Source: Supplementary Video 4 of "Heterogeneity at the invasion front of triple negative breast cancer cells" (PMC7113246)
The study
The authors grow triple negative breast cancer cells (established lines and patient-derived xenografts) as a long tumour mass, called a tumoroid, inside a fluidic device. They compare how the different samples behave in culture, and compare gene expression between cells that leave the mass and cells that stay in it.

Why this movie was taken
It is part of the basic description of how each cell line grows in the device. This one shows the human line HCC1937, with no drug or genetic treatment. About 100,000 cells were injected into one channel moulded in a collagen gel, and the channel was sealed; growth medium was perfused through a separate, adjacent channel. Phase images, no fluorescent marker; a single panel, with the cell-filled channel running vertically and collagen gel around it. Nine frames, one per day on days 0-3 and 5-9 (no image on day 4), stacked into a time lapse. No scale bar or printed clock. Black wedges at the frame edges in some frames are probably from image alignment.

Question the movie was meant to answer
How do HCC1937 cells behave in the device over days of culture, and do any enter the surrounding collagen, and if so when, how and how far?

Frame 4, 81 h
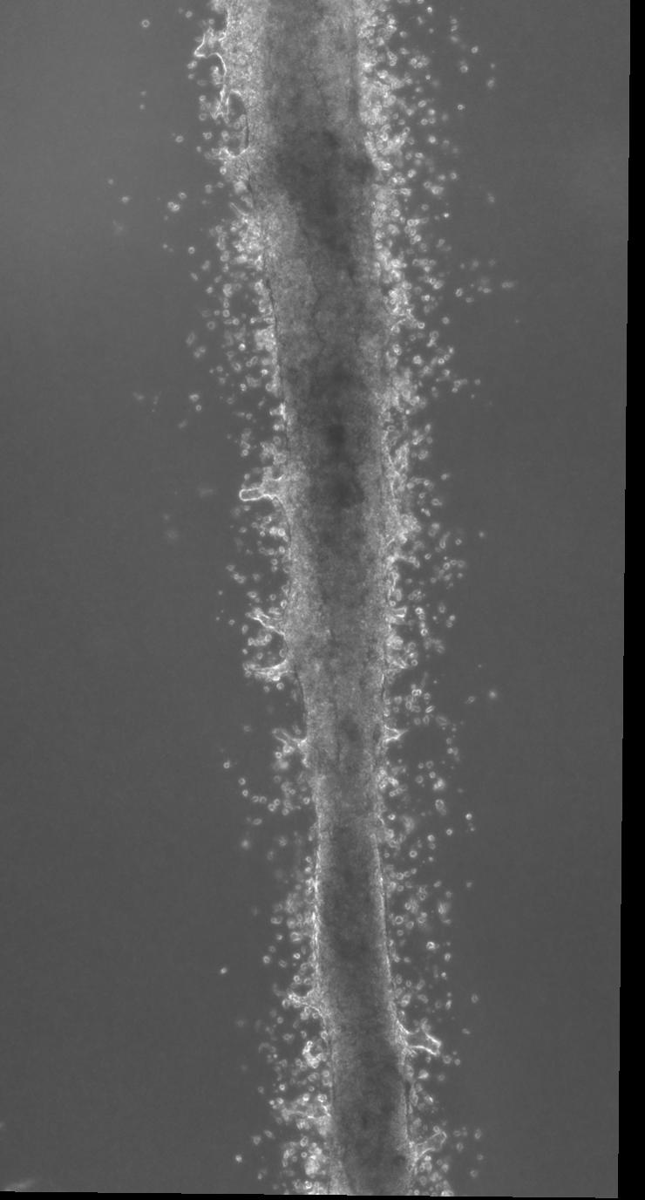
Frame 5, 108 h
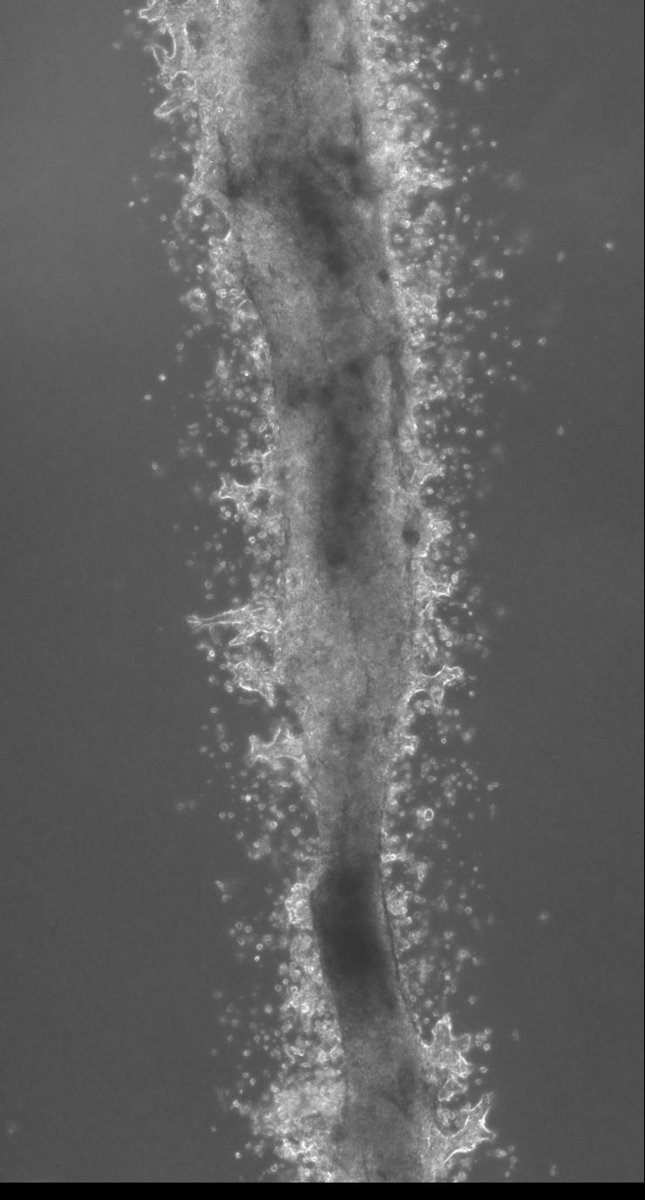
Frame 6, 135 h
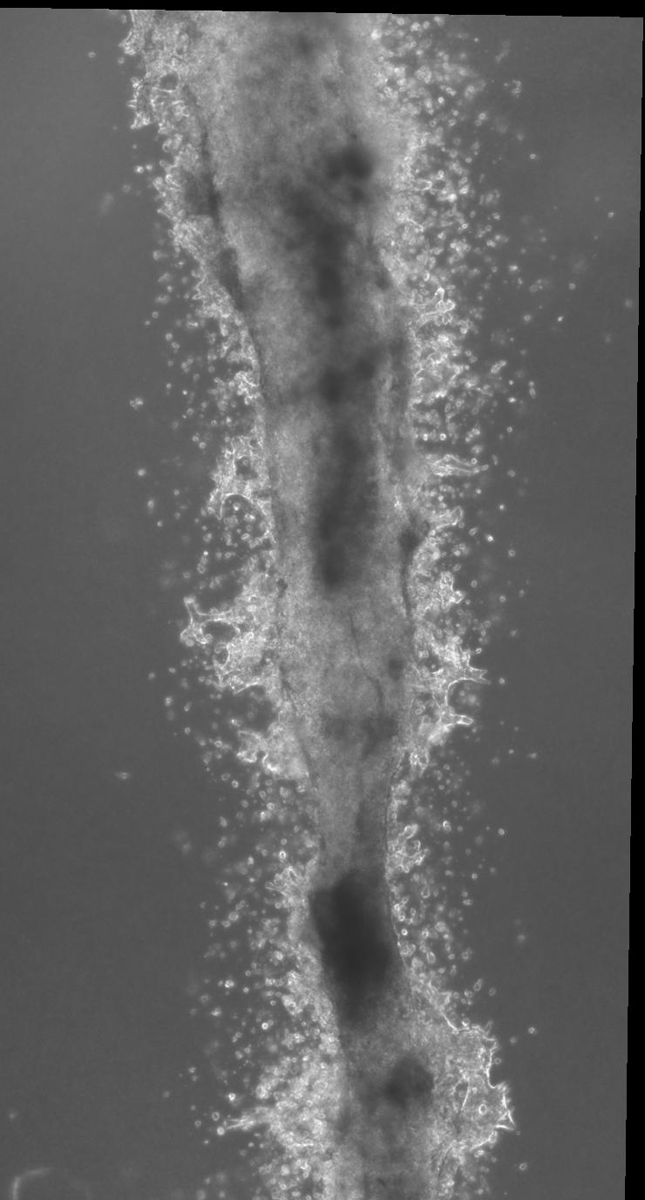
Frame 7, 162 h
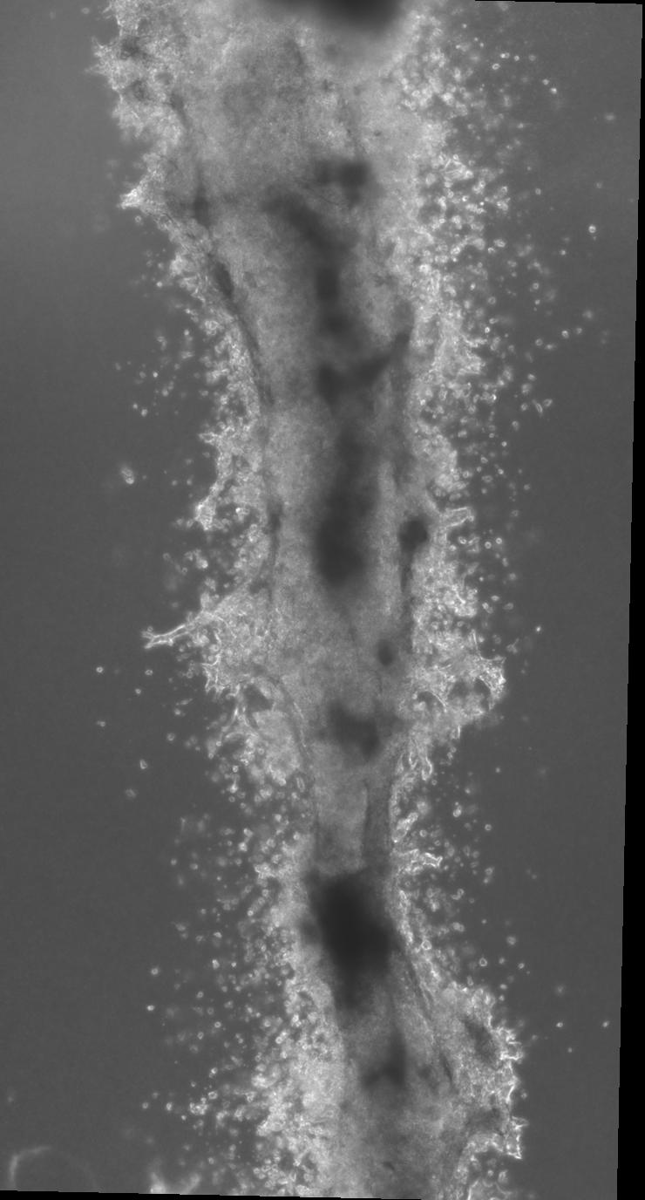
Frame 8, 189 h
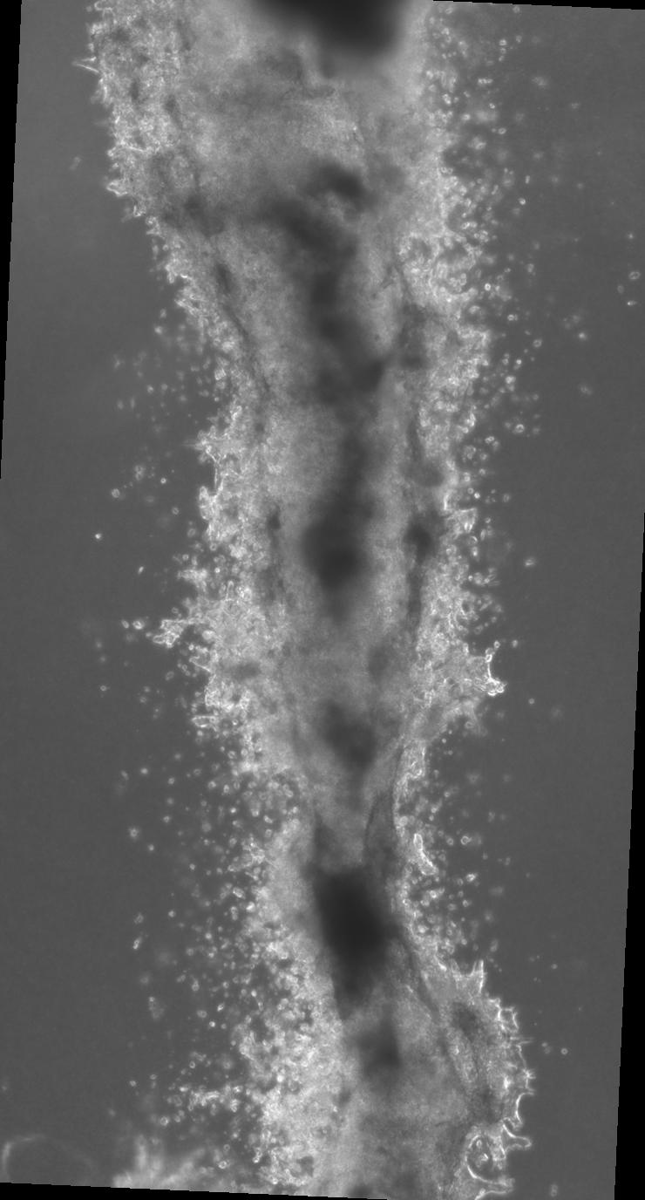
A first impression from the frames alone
The cell column may have thinned or torn at the neck, with the dark block as a retracted end. Seen: on day 3 the lower mass is narrow but evenly grained. By day 5 a dark block with a fairly sharp upper edge has formed, and directly above it the channel is narrow and pale. On days 6-7 this pale stretch looks smooth and loses most of the grain that marks packed cells elsewhere, while the dark block stays in place below it. Inference: a contractile cell column held at other points could have pulled apart here, leaving a cell-poor segment and a dense plug. The pairing of pale neck and dark block is then one event, which local death or thickening alone would not predict. The earlier notes treat the block only as thickening, folding or death. The missing day 4 falls in the critical interval.

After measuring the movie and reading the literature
Dark plug forms in tumour column; tear unproven
In the one film of this breast cancer line, a dark plug forms below an already narrow stretch of the cell column between days 3 and 5, but that stretch keeps cell-like texture through day 7, so a tear there is not shown, though one hidden under surface cells cannot be ruled out.

The deciding tests, nuclear counts or sections through this neck and an image on day 4, do not exist for this movie. What follows rests on one block, in one device, seen in phase projection.

HCC1937 cells start as an even column filling a collagen channel. The column narrows by roughly 30% in the first day and then sheds cells into the gel. Between the day 3 and day 5 images a dark block appears in its lower part. It is present in all five later frames, falls from gel brightness to about half of it, and keeps its upper edge within 7 rows. No matching step crosses the neighbouring gel, so it is not a seam.

The claim that the neck loses most of its cell grain on days 6-7 fails. Through day 7 the neck keeps four to five times the texture of bare gel, and its later loss is shared by a mid-column box. Two measurements lean the other way: relative neck grain dips in frame 5, when the block first appears, and the neck pales one frame later. Both are brief or shared, but they fall in the interval that matters.

The timing does not favour a snap. From day 3 to day 5 the neck did not pale; the stretch below the block did. The neck was already narrow and pale on day 3. Nor is the block alone: a fixed threshold finds none to one dark body up to day 5 and six to nine afterwards, some of them at the edge or in fragments. Among the five other movies, only BT549 forms separate clumps; three samples keep a continuous core.

I infer patchy condensation or thickening of the core, at about 55%. Contraction as the cause is untested, and the block's dark area grew, which simple shrinkage would not predict.

The paper's text says only that the culture became unstable and deformed its channel. Its supplementary sections show a compact HCC1937 column with empty space beside it and, in one of six panels, two pieces separated by a gap. The day is unstated, the site differs, and sectioning could produce the gap. It makes breakage plausible here without showing it.

So the plug is seen, lasting loss of cells at the neck is not, and a hidden tear stays possible at about one in five to one in four. As a finding it adds the place and time of one plug to an instability the authors already report.

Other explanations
1. Tear at the neck with the block as retracted end, about 25%. For: sharp upper edge; neck already narrow on day 3; relative grain dip in frame 5 and paling in frame 6; in 1 of 6 HCC1937 section panels (ADAM19) two rounded column pieces face each other across a gap. Against: texture persists and the ratio recovers; no paling when the block appeared; the stretch that brightened was below; the edge moves at most 7 rows in frames 5-9. A retraction completed before day 5 would leave a still edge, so the last point is weak. The surface cells could hide a core gap.

2. Local death or debris, about 12%. For: darkening, no grain. Against: Ki67 in HCC1937 tumoroid about 65% (read from the plot) and no obvious large dead core in the H&E panel; neither is matched to this block or day.

3. Folding or out-of-plane displacement, about 7%. For: the channel bends and bulges at lower right. Against: darkens in place without sideways shift.

4. Seam, shading or focus artefact, under 1%: no matching step in gel, persists in 5 of 5 frames.

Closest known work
Nearest: PMC7113246 (source, opened). Same culture; reports instability and channel deformation, plots no core breakage, and prints one section with separated pieces. BT549 clumping there is the nearest parallel. Left as new: only the timing and position of one plug, in one device.
PMC5589910 (device paper, keyword passages opened): 500 µm molded channel, prostate cells, stable at least three weeks; chosen size can show central hypoxia or necrosis. The passages returned do not describe breakage.
PMC13768457 (passages opened): MDA-MB-231 peripheral aggregates compacted in 9 of 9 spheroids that had them. Same: compaction. Differs: line, matrix, geometry, no column.
PMC7192581 (abstract only): tumour spheroids contract collagen.
Untested lead from memory: a 2013 report on necking and failure of tethered contractile microtissues; the id tried was not in the open collection.

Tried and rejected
Stitch seam: no step in gel. Neck as a channel wholly free of cells: texture and brightness exceed gel through day 8. Lasting neck-specific grain loss: ratio to one mid-column box recovers after a dip in frame 5. Ongoing retreat from the neck after day 5: edge still; retreat before day 5 untested. Neck width after day 1: automatic threshold catches invading cells, so thinning was not measured. Steady shrinkage of the block: not found, area grew. Air bubble: not measured; judged unlikely because the block lacks the ringed look of bubbles in other movies.

